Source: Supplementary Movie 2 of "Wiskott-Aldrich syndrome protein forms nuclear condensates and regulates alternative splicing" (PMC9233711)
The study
The authors study what the Wiskott-Aldrich syndrome protein (WASP), an actin nucleation factor, does in the nucleus. In part of the work they use a light-controlled Cry2 system in cultured human HEK293 cells to examine how WASP and pieces of it behave in living cells.

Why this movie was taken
It is one of a set comparing full-length WASP with its predicted N-terminal and C-terminal intrinsically disordered regions. Here only the N-terminal region is expressed, fused to mCherry (red), Cry2, which self-associates under blue light, and a nuclear localization signal. Red therefore reports where the fusion protein is. Cells were activated with a 488 nm laser and imaged live on a confocal microscope at 37 °C. Single panel, 41 frames; the printed clock runs from 00:00:00 to 00:04:00, read here as hours:minutes:seconds (4 min, about 6 s per frame if evenly spaced). Scale bar 2 µm.

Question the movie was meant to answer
Does the distribution of the red fusion protein change over time under blue light, and if so how and where?

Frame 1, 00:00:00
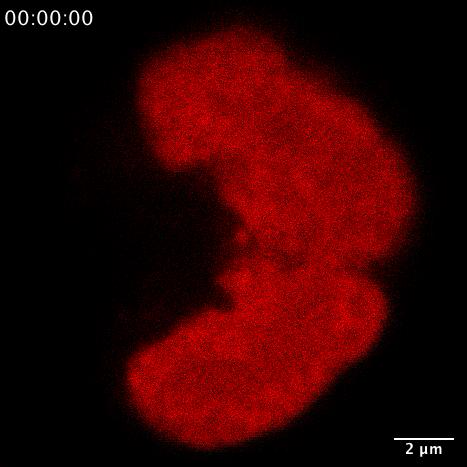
The nucleus of a living HEK293 cell holds a dispersed pool of WASP's N-terminal disordered region, fused to mCherry and Cry2. The nuclear localization signal engages importins, which carry the fusion through the nuclear pores. That explains why mCherry fills the nucleus while the surrounding cytoplasm is nearly empty. Full-length WASP uses its C-terminal VCA segment to bring actin monomers and the Arp2/3 complex together for branched filament nucleation [PMC387265]. This N-terminal piece should lack that activity, so the test concerns its self-association rather than actin assembly.

Blue light excites Cry2's flavin, and Cry2 then oligomerizes within seconds, raising the local valency of whatever is attached. If the disordered region makes enough weak contacts of its own, the clusters could grow into condensates; if not, the protein should stay dispersed or form only small, reversible clusters.

At time zero the fusion looks diffuse, with only mild mottling and slightly dimmer patches that probably reflect chromatin or nucleoli, and no clear round foci. A small bright body sits against the inner edge of the nucleus where the two lobes meet; it could be a nuclear protrusion or a small cytoplasmic body, and because it is there from the first frame it is unlikely to be a cluster that the light built. The nucleus is deeply indented and about 14 µm long, pinched between two lobes; two abutting nuclei cannot be excluded from one optical plane.

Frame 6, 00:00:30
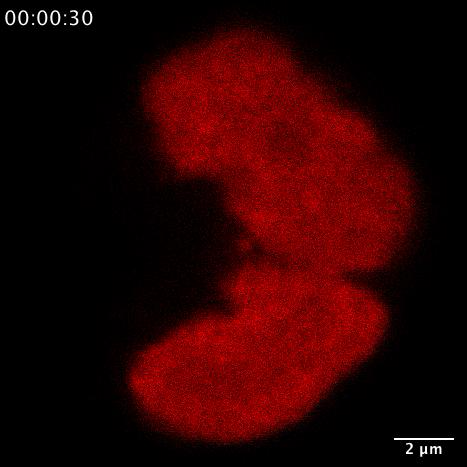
WASP's N-terminal region stays dispersed through the first 30 seconds of light: mCherry still fills both lobes, and no round foci appear or grow. Cry2 has probably already begun to oligomerize, since in other optogenetic work it responds within seconds and strongly self-associating disordered regions can form droplets within tens of seconds. Here any oligomers are presumably too small to resolve, either because this region makes few contacts with itself or because its concentration is below the threshold for condensation.

The nucleoplasmic signal falls by about a tenth in both lobes, fastest in the first 6 seconds and without bright clusters to account for the loss, so bleaching is likelier than redistribution. A rounded region of the upper lobe, about 1 µm across, increasingly excludes the fusion; it is probably a nucleolus coming into the optical plane. The cleft deepens from its outer end, consistent with slight nuclear movement or refocusing, and keeps two abutting nuclei possible.

The small body at the inner edge persists without growing and by 0:30 is set off from the upper lobe by a dim gap, which favours a cytoplasmic body over a nuclear protrusion. A second, much fainter body lies about 1.5 µm out in the cytoplasm beside the upper lobe at 0:06 to 0:12 and is then lost.

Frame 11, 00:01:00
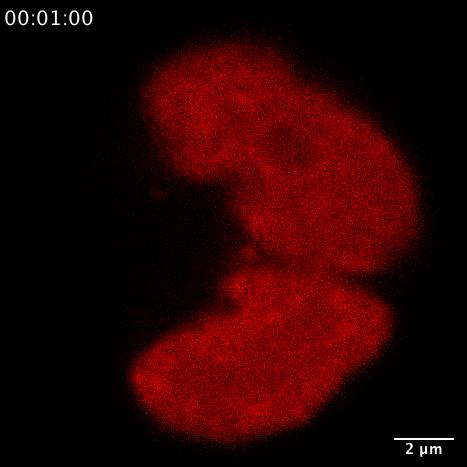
WASP's N-terminal region is still dispersed after a minute of light: mCherry fills both lobes, and the faint mottling inside them keeps much the same pattern rather than maturing into round, growing foci. A texture that stays put and travels with the nucleus is what uneven chromatin density would impose on a soluble protein. Any Cry2 oligomers therefore remain below what this image resolves. This weakens the idea that the experiment simply needed longer than 30 seconds, though slow nucleation or too low a concentration remains possible.

The region excluding the fusion in the upper lobe becomes clearer while that lobe's tip draws in slightly and its outer flank bulges. Together these changes favour a nucleolus coming into the optical plane as the nucleus moves or focus drifts, rather than protein being expelled from it.

A faint spot appears against the outside of the upper lobe within the first few seconds of this interval, drifts slightly away from it and persists without growing. It could be a nuclear bleb tip or a lysosome, where mCherry stays fluorescent [PMC3931630]; a small cytoplasmic cluster cannot be excluded. The older body at the inner edge is also unchanged in size.

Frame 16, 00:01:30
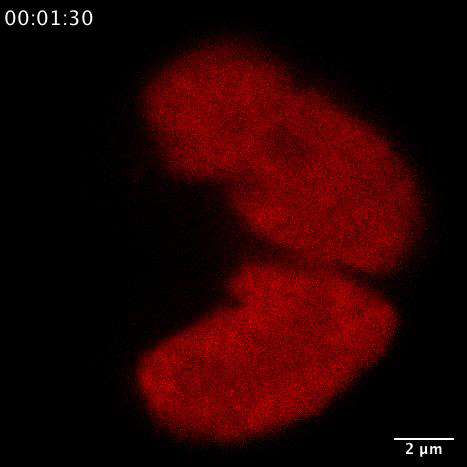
WASP's N-terminal region remains dispersed after 90 seconds of light, with mCherry still filling both lobes and no foci nucleating or growing. The brighter mottles largely keep their places but neither round up nor deplete their surroundings, as condensates drawing on a shared pool should; they fit a soluble protein filling the spaces in chromatin. Cry2 oligomerization alone therefore still seems insufficient to make this region condense visibly at this expression level.

The main change is at the junction between the lobes. Between about 1:18 and 1:30 the small body at the inner edge disappears and the gap begins to open from that end, where the signal drops to about half that of the lower lobe; the middle of the junction still carries about three quarters of it. Their near coincidence suggests a slight axial shift of the nucleus or focus, which would carry the body out of the plane, rather than a cluster dissolving. Signal still spans the junction, so overlapping edges of two abutting nuclei and one deeply folded nucleus both remain possible.

The faint spot outside the upper lobe also fades early in the interval. The presumed nucleolus keeps excluding the fusion.

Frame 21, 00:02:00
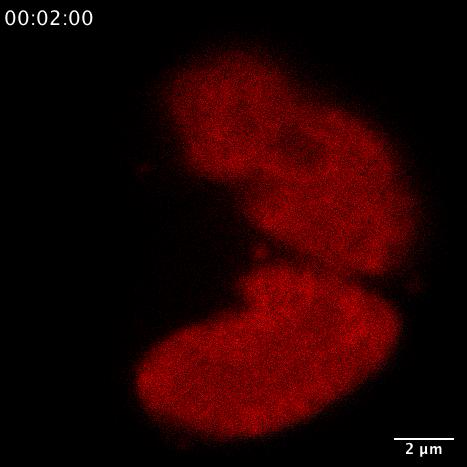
WASP's N-terminal region still does not condense in the nucleus after two minutes of light: mCherry fills both lobes, and the mottling gives rise to no round, growing foci. Cry2 clustering therefore still lacks enough help from this region's own contacts to build visible condensates.

The small body in the cleft returns by 1:36, dims at 1:42 and is back from 1:48, now separate from both lobes, as a mobile cytoplasmic body drifting through focus would be. The spot beside the upper lobe also returns, and faint ones appear outside the junction and below the lower lobe. Lysosomes holding mCherry could explain them. Small Cry2 clusters of cytoplasmic fusion remain possible, but the cleft body was already present in the first frame, which argues against the light having built it.

The upper lobe's tip draws in by about 1 µm with a soft edge and dims, and its presumed nucleolus looks broader, while the lower lobe keeps roughly its size. The inner half of the cleft opens further, to about a third of the lower lobe's signal by 1:54. The upper lobe is probably tilting or deforming through the plane independently, which fits two abutting nuclei but does not prove it.

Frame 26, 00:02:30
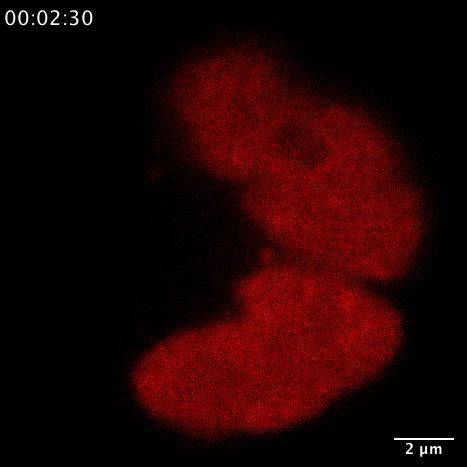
WASP's N-terminal region stays soluble through two and a half minutes of light: mCherry still fills both lobes, and although individual mottles persist, none rounds up or grows. Continued illumination has not tipped it into visible condensation, so slow nucleation becomes a weaker explanation, although a concentration below threshold remains possible.

The changes are in nuclear shape and position. The upper lobe's lower end shifts outward and toward its neighbour by a few tenths of a micrometre, mostly by 2:12, and dim signal again spans the middle of the cleft. Sloping nuclear edges overlapping within the optical section could produce this, as could a real connection, so the junction still does not decide between one nucleus and two. The presumed nucleolus now excludes the fusion more distinctly.

The body in the cleft varies in brightness without growing, and the one beside the upper lobe drifts about 0.4 µm closer. The spots outside the junction and below the lower lobe fade. This mobility fits vesicles passing through focus, though their identity remains uncertain.

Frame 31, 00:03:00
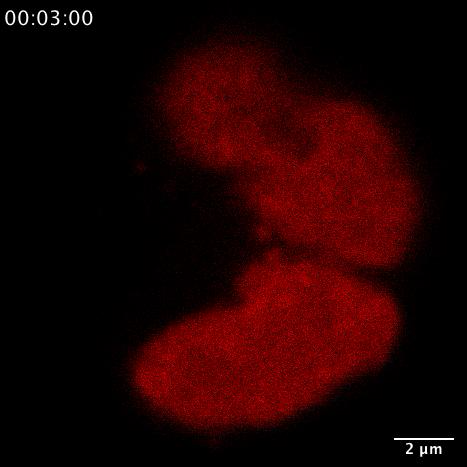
WASP's N-terminal region remains dispersed after three minutes of light, with mCherry still filling both lobes and no internal focus nucleating or growing. Any Cry2 oligomers still fail to recruit enough material to form visible condensates. A slightly dimmer patch toward the lower lobe's outer end has been there, about a tenth below its surroundings, since the start, so it reflects standing nuclear structure, possibly chromatin or an out-of-plane nucleolus, rather than protein leaving it.

The nuclear envelope changes more than the protein's distribution. Both lobes shift by about 0.3 to 0.4 µm in the same direction, suggesting movement of the whole cell or the field. The upper lobe's tip travels with it, still dimmer and softer than the rest but little changed. From about 2:48 a small, blunt projection appears on the lower lobe's cleft-facing edge. It could be a nuclear bleb, a fold entering the plane or a second cytoplasmic body touching the margin, and its signal does not exceed the nucleoplasm's, unlike a dense cluster.

The cleft body moves about 0.8 µm to the upper lobe's margin, farther than the lobes shift, supporting independent mobility. Another small spot comes into view against the lower lobe's outer margin, clearest at 2:54.

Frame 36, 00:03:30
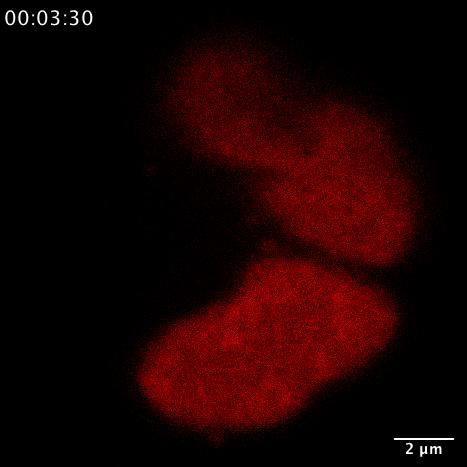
WASP's N-terminal region still forms no visible condensates after three and a half minutes of light: mCherry fills both lobes, and the lower lobe's brighter patches are irregular and do not grow into round foci. Those patches probably reflect chromatin texture in the optical plane.

The upper lobe dims progressively, especially at its tip, its cleft-facing margin recedes and its in-focus area shrinks by about a quarter, while the lower lobe stays bright. Bleaching alone would hardly single out one lobe, and no foci form to collect the lost signal, so the upper lobe is probably tilting or moving out of focus. Between 3:06 and 3:30 the cleft darkens along its whole length, including the middle that had kept signal until now, so two abutting nuclei gain plausibility.

Two separate bodies now lie in the cleft. The older one brightens beside the upper lobe at 3:06, nearly vanishes at 3:12, returns at 3:18 and fades again. The lower lobe's projection is seen at the same time, and by 3:24 it is a detached round spot just off that lobe's margin. It is therefore not the older body relocated; it may be a nuclear bleb cut in cross-section or a second vesicle that had been touching the nucleus.

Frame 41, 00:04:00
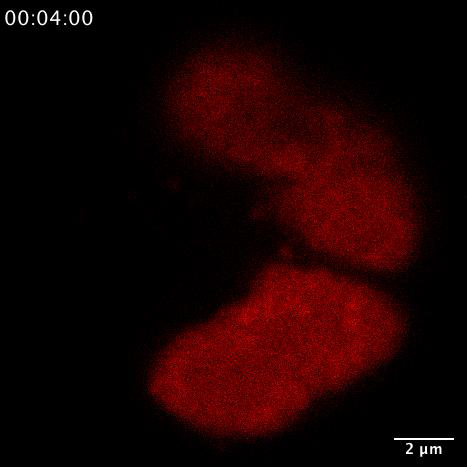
WASP's N-terminal region finishes four minutes of blue light still dispersed: mCherry fills both lobes, and the lower lobe's irregular brighter patches persist, moving with the nucleus, without rounding up or growing. This region therefore seems to add too little self-association to Cry2's own clustering to form visible condensates at this expression level. The movie cannot exclude submicroscopic oligomers, and it contains no independent readout that Cry2 was activated.

Both lobes shift in the same direction, the lower by about 0.4 µm and the upper by about 0.2 µm, as whole-cell or stage drift would produce. The upper lobe changes unevenly: its tip regains a little brightness while its outer flank softens and dims and its presumed nucleolus blurs into that dim region. The lower lobe stays sharper, so the upper one is probably rolling through the focal plane on its own. With the cleft dark throughout, two abutting nuclei are now the likelier reading.

Small cytoplasmic bodies persist beside the nuclei. The one near the upper lobe moves about 0.9 µm, farther than the lobes, and the one in the cleft slides about 0.6 µm along the lower lobe's margin. The one below the lower lobe is brightest near 3:42 and then fades. None visibly enlarges, consistent with mobile vesicles.

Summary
The nuclear localization signal concentrates WASP's N-terminal disordered region, fused to mCherry and Cry2, in the nucleus. Blue light should make Cry2 oligomerize within seconds, and visible condensates would then be expected only if the attached region added enough weak contacts. From 00:00:00 to 00:04:00 the fusion stays dispersed through both nuclear lobes. Its mottling largely persists and moves with the nucleus, as chromatin texture would, and no round focus nucleates or grows.

The nuclei change more than the protein's distribution. A presumed nucleolus in the upper lobe excludes mCherry increasingly clearly from about 00:00:30 and blurs by 00:04:00. The inner part of the junction between the lobes opens from about 00:01:24 to 00:01:54 and partly fills by 00:02:30; the whole junction darkens from about 00:03:06 to 00:03:30 and stays dark, so two abutting nuclei are likelier than one indented nucleus. mCherry dims overall, by about a quarter in the lower lobe, probably by bleaching. The upper lobe dims more, in two steps (00:01:30–00:02:00, mostly at its tip, and 00:03:00–00:03:30), probably because it tilts or leaves focus. Small cytoplasmic bodies come and go without enlarging.

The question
The fusion's distribution does not visibly change in response to blue light: mCherry remains nuclear and dispersed, without condensates, at 00:00:00, 00:01:00, 00:02:00, 00:03:00 and 00:04:00. The dimming, the dark patches and the shape changes are better explained by bleaching, nuclear movement and focus than by redistribution. The companion movies sharpen this: full-length WASP fused to the same light-controlled system forms many nuclear foci within 3 to 6 seconds, which then grow, whereas the C-terminal region, like this one, stays dispersed for its two minutes. In these cells neither disordered region alone suffices for visible condensation. In other work mCherry-tagged Cry2 by itself also clusters little [PMC5482817], so staying diffuse is what a region adding few contacts would do. The movie answers only partly whether the region can self-associate at all, because oligomers below resolution would be missed, Cry2 activation in this cell has no independent readout, and expression may lie below threshold.

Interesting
1. Small mCherry-positive bodies lie outside the nuclei, some moving up to about 0.9 µm between notes; the one in the cleft is there from the first frame, and two are in the cleft together after 00:03:00. They could be lysosomes holding degradation-resistant mCherry, nuclear blebs or small cytoplasmic Cry2 clusters, the last less likely for a body present at the start. Confidence is high that they exist, low for identity. LysoTracker, a lamin marker and a light-insensitive Cry2 mutant would separate these.

2. The two lobes may be separate nuclei, in one binucleate cell or two neighbours, or one deeply folded nucleus. Confidence in two nuclei is moderate. Z-stacks with lamin and membrane markers would settle this; photobleaching one lobe would test whether the nucleoplasm is continuous.

3. A rounded region clearly excludes the fusion in the upper lobe, and a fainter patch toward the lower lobe's outer end is slightly dimmer throughout. If they are nucleoli, the N-terminal region may partition poorly into that dense, RNA-rich phase. Confidence is moderate for the upper region, low for the lower. Co-imaging fibrillarin or nucleophosmin, with mCherry-Cry2-NLS alone as control, would show whether exclusion is specific to WASP.

